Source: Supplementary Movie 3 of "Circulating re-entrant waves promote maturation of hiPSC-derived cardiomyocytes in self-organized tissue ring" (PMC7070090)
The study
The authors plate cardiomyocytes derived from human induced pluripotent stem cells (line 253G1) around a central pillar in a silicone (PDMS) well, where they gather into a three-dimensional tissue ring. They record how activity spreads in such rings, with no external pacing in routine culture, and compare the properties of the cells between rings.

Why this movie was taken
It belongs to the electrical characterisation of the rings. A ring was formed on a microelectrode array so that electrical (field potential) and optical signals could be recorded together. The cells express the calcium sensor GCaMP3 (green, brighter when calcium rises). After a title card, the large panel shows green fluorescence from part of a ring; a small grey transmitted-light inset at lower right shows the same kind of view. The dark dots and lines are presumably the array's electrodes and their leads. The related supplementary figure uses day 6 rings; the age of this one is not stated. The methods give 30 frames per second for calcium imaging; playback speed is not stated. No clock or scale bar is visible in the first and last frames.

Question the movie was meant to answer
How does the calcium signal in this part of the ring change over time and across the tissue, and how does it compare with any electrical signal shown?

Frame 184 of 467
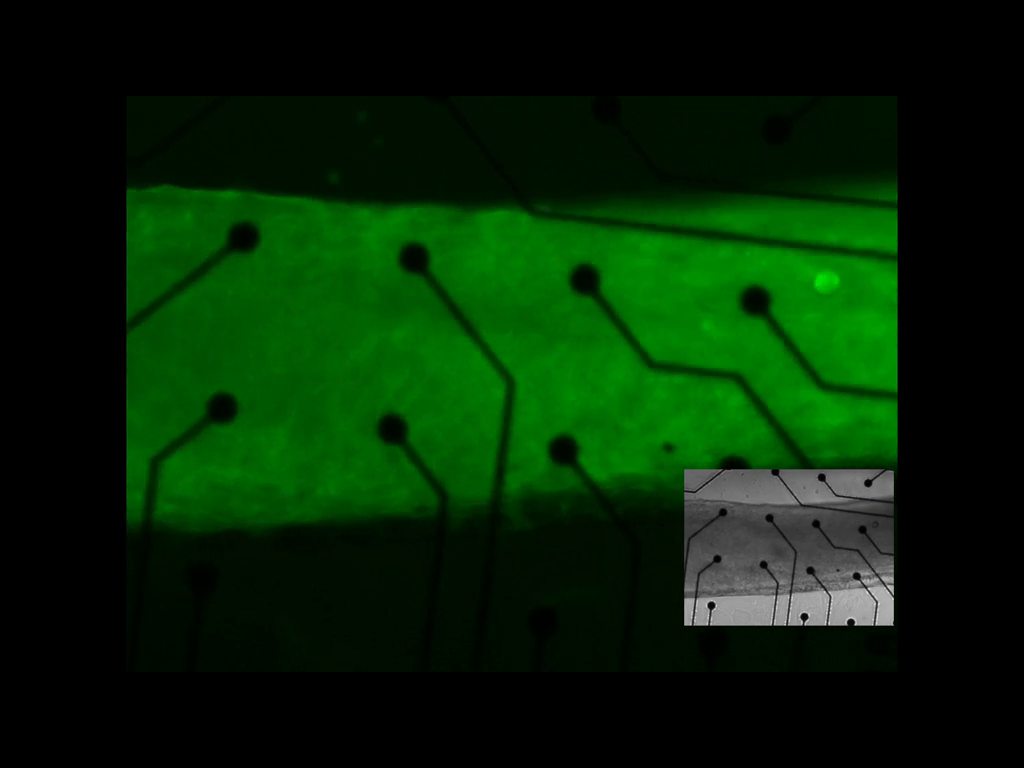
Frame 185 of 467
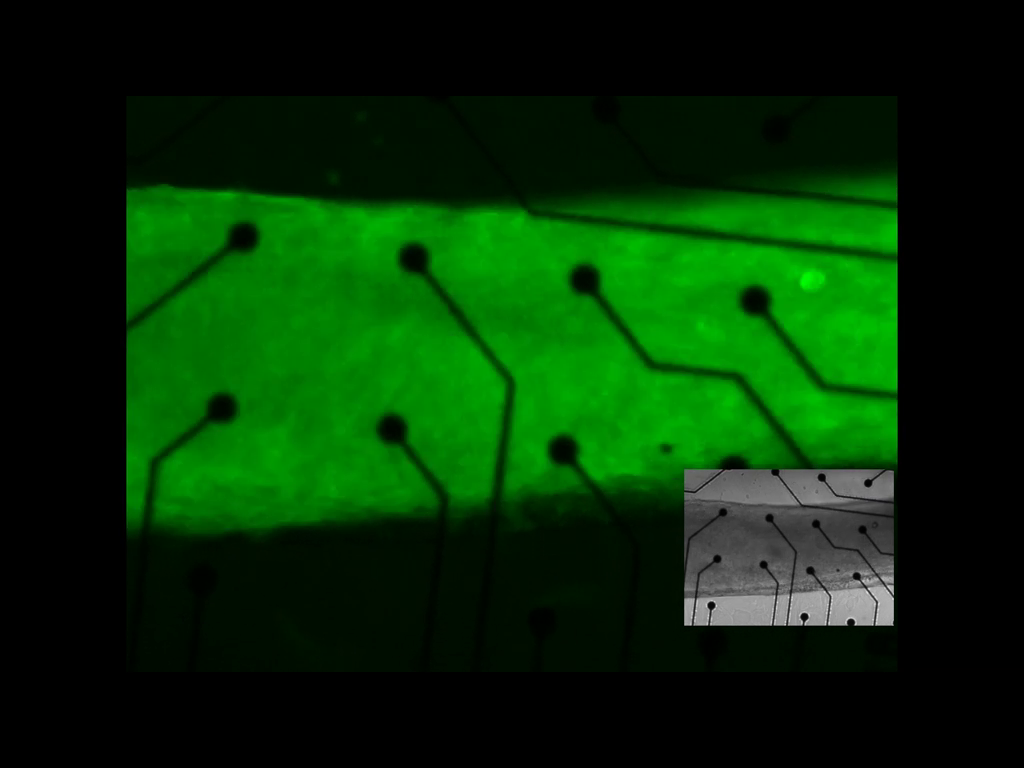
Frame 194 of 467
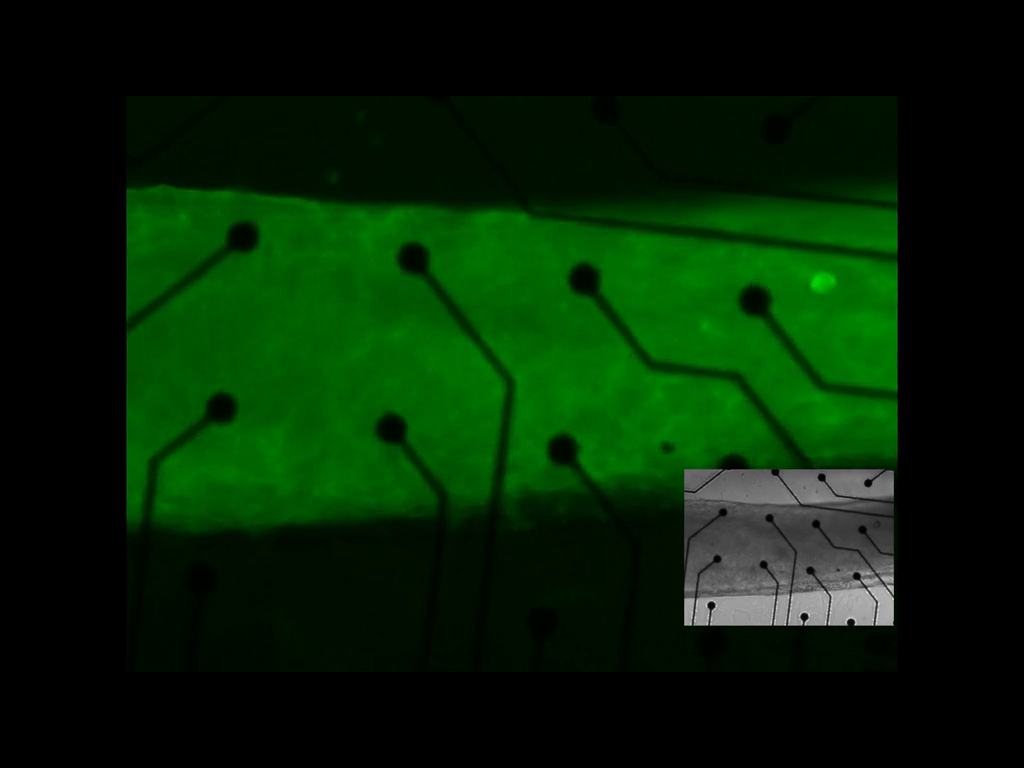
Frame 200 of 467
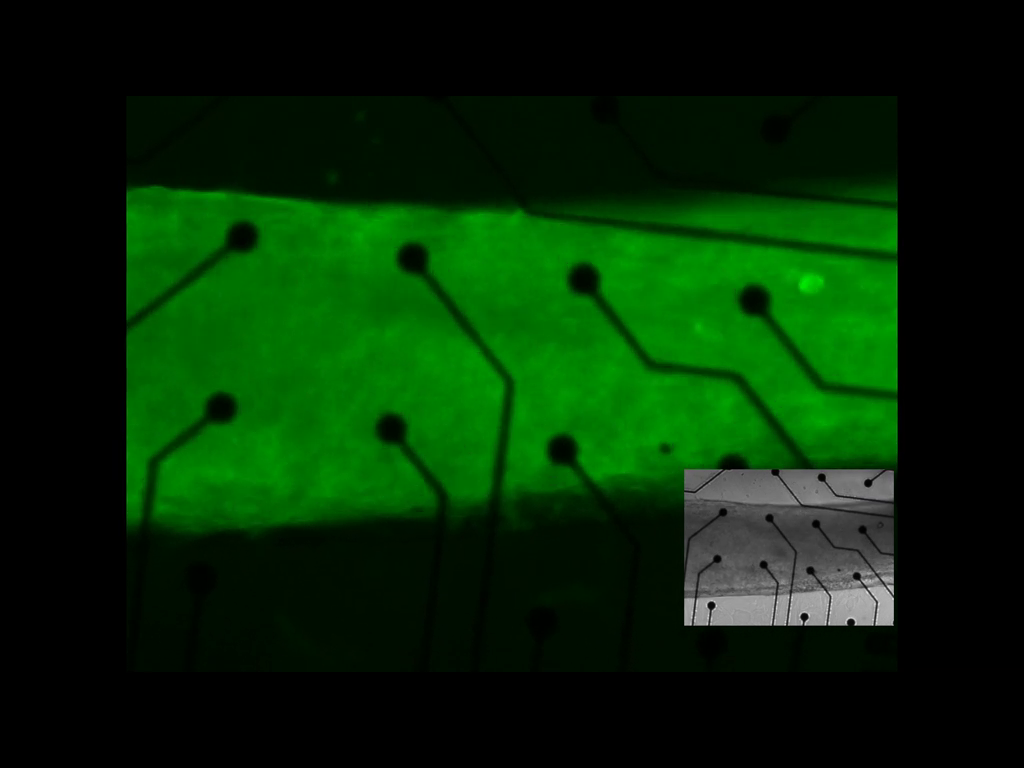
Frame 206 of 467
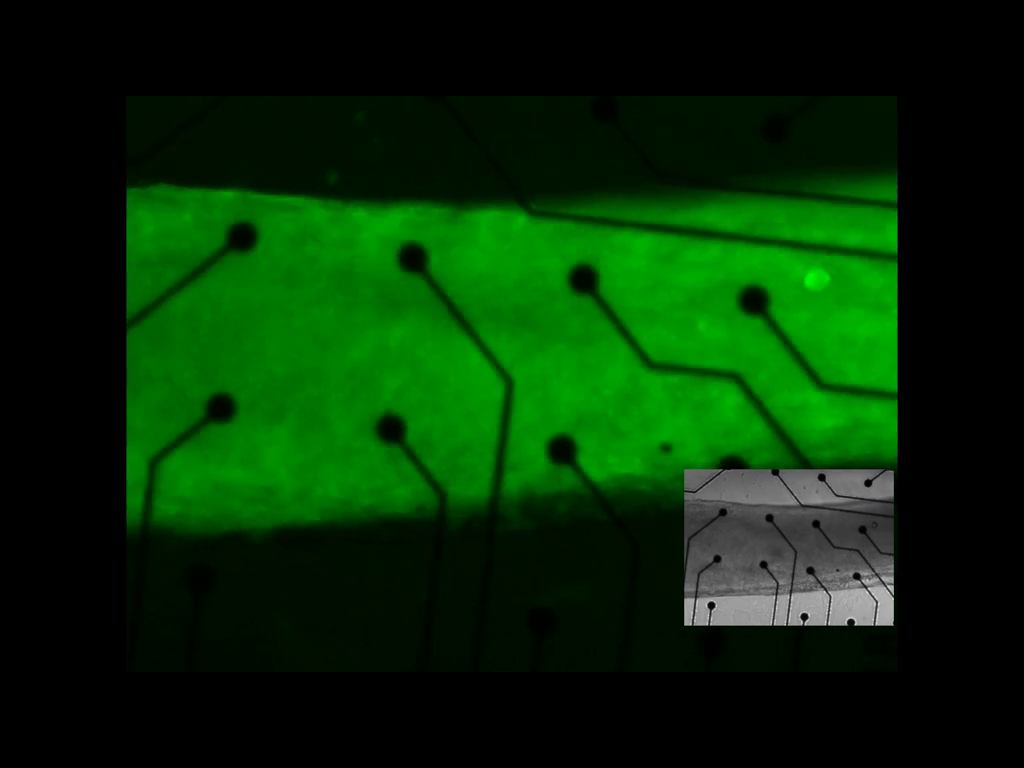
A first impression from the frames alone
The tissue marker travels a loop: it goes out along one path and returns along another. Seen in frames: at similar distances along the ring, the body lies closer to the upper margin on its leftward swing (frames 185, 195, 207, 370, 380, 391, 392, 467) than on its return (frames 117, 200, 330, 395, 398). Read off the close-ups, it sits about 24-27 display units above the electrode centre going out and about 20-22 returning, against a lengthwise swing of about 28-33. The notes treat the motion as one-dimensional. Established knowledge: a one-dimensional back-and-forth pull retraces its path, whereas pulls in different directions at different times produce a loop. Inference: tissue on the upper right shortens first and pulls the marker up and right, then local and left-hand tissue takes over. The loop's sense of rotation may then be a mechanical readout of wave direction that needs no calcium sensor. Viscoelastic hysteresis or tilting in depth could also contribute.

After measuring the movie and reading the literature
Beating heart-ring tissue moves in a loop
In one beating ring of human heart cells, a bright spot went out along one path and back along another on all 33 beats tracked, but nearby tissue looped in both senses under the same wave, so the turning sense alone does not show which way the wave runs.

What could not be tested comes first: this movie holds one ring with one wave direction, filmed at one focal plane, so cause and any dependence on wave reversal remain untested.

The first reader noticed that a bright body in a beating human heart-cell ring seems to go out along one path and return along another. That is correct. Tracked against fixed electrodes, it runs round an open loop about 26 pixels long and 4 high, in the same sense in 33 of 33 beats, while 7 of 7 electrodes enclose no area. Outward and return heights do not overlap, and a second tracker agrees. Drift and duplicated frames were handled.

The order of events suggests a mechanism. Calcium crosses from right to left, and displacement progresses the same way. As local calcium is just starting to rise, the body is already moving right and up, towards tissue that fires first; then it swings left while high, drops and returns low. The lead is one phase bin at most. I infer an upstream pull followed by local and downstream shortening, with strong shear and turning near the body. Thickening of the contracting tissue is only part of it: lengthwise and crosswise strain are clearly opposed at 6 of 10 sites, weakly at 1, and not at 3. Depth tilt is not excluded.

The stronger claim, that the turning sense reads out wave direction, fails as stated. Averaging odd and even beats separately, 131 of 166 overlapping patches have a reproducible loop: 70 counter-clockwise and 61 clockwise, under the same wave. A rule based on side of the band fits the right upper region (16 of 16) and left lower region (20 of 21), but not the left upper (7 of 20), middle, or right lower (7 of 15) regions. I therefore give it low probability, and withdraw my earlier statement that the right-hand third fits.

In Movie 6, the one other movie with a trackable mark, the loop was small and unstable in sense, so the finding did not repeat there.

Supplementary Fig. 5, which shows this experiment, plots electrical measures and no motion; the passages read and Fig. 1 do not discuss tissue paths. Repeatable contraction-relaxation loops are already known from beating hearts, and pacing-dependent motion directions from hiPSC-cardiomyocyte sheets on arrays. What is left is the loop in one engineered ring and its patchwork of senses: real, modest, and a new case of a known kind.

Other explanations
1) Tilt or out-of-plane motion of thick tissue viewed at one focal plane: not testable here; the upper right margin is out of focus; about 20% as main cause. 2) Viscoelastic hysteresis: the explanation offered for epicardial loops in PMC5387404; can widen a path but needs a second direction of motion to enclose area; about 10% as main cause, contribution open. 3) Tracking, drift or brightness artefact: evidence against is 7 of 7 null electrodes, a second tracker and split halves; under 2%. 4) Sense alone as wave-direction read-out: contradicted (70 versus 61). 5) Sense plus side of the band as read-out: mostly not borne out, see novel case.

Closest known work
Nearest: PMC5387404 (opened, passages): a video marker on beating hearts follows a well-conserved contraction-relaxation trajectory every beat, drawn counter-clockwise and called a kind of hysteresis loop. Same: repeatable open loop. Left as new: the loop in an engineered ring with a circulating wave, and a map showing both senses in one field. PMC7511828 (opened): hiPSC-cardiomyocyte sheets on electrode arrays; directions of contraction and relaxation motion depend on pacing site. Same: motion depends on wave origin; differs: direction histograms, no loop sense. PMC12143780 (opened, passages): an extending wave runs ahead of contraction in frog skeletal muscle; same idea as the early pull. PMC7031392 (opened, passages): same group, wave model in rings, no motion in those passages. PMC13628578 (opened, passages): waves and displacement on chips, no loop in those passages.

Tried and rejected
Against my own reading: simple thickening fails at 3 of 10 strain sites and in four of six upper or lower regions. My first draft said that the right-hand third shows the expected sign change across the width; the split-half count does not support it (right lower 7 clockwise, 8 counter-clockwise), and I withdraw it. Movie 6 did not repeat the loop with a stable sense; calcium winds the same way in its stimulated and re-entrant episodes, so there was no direction reversal, yet loop sign differed (weak). The Movie 6 shadow used as control was itself noisy and moved periodically. First electrode seeds and first Movie 6 tracker failed and were redone. Wave speed was not used: pixel scale and playback speed are not stated.

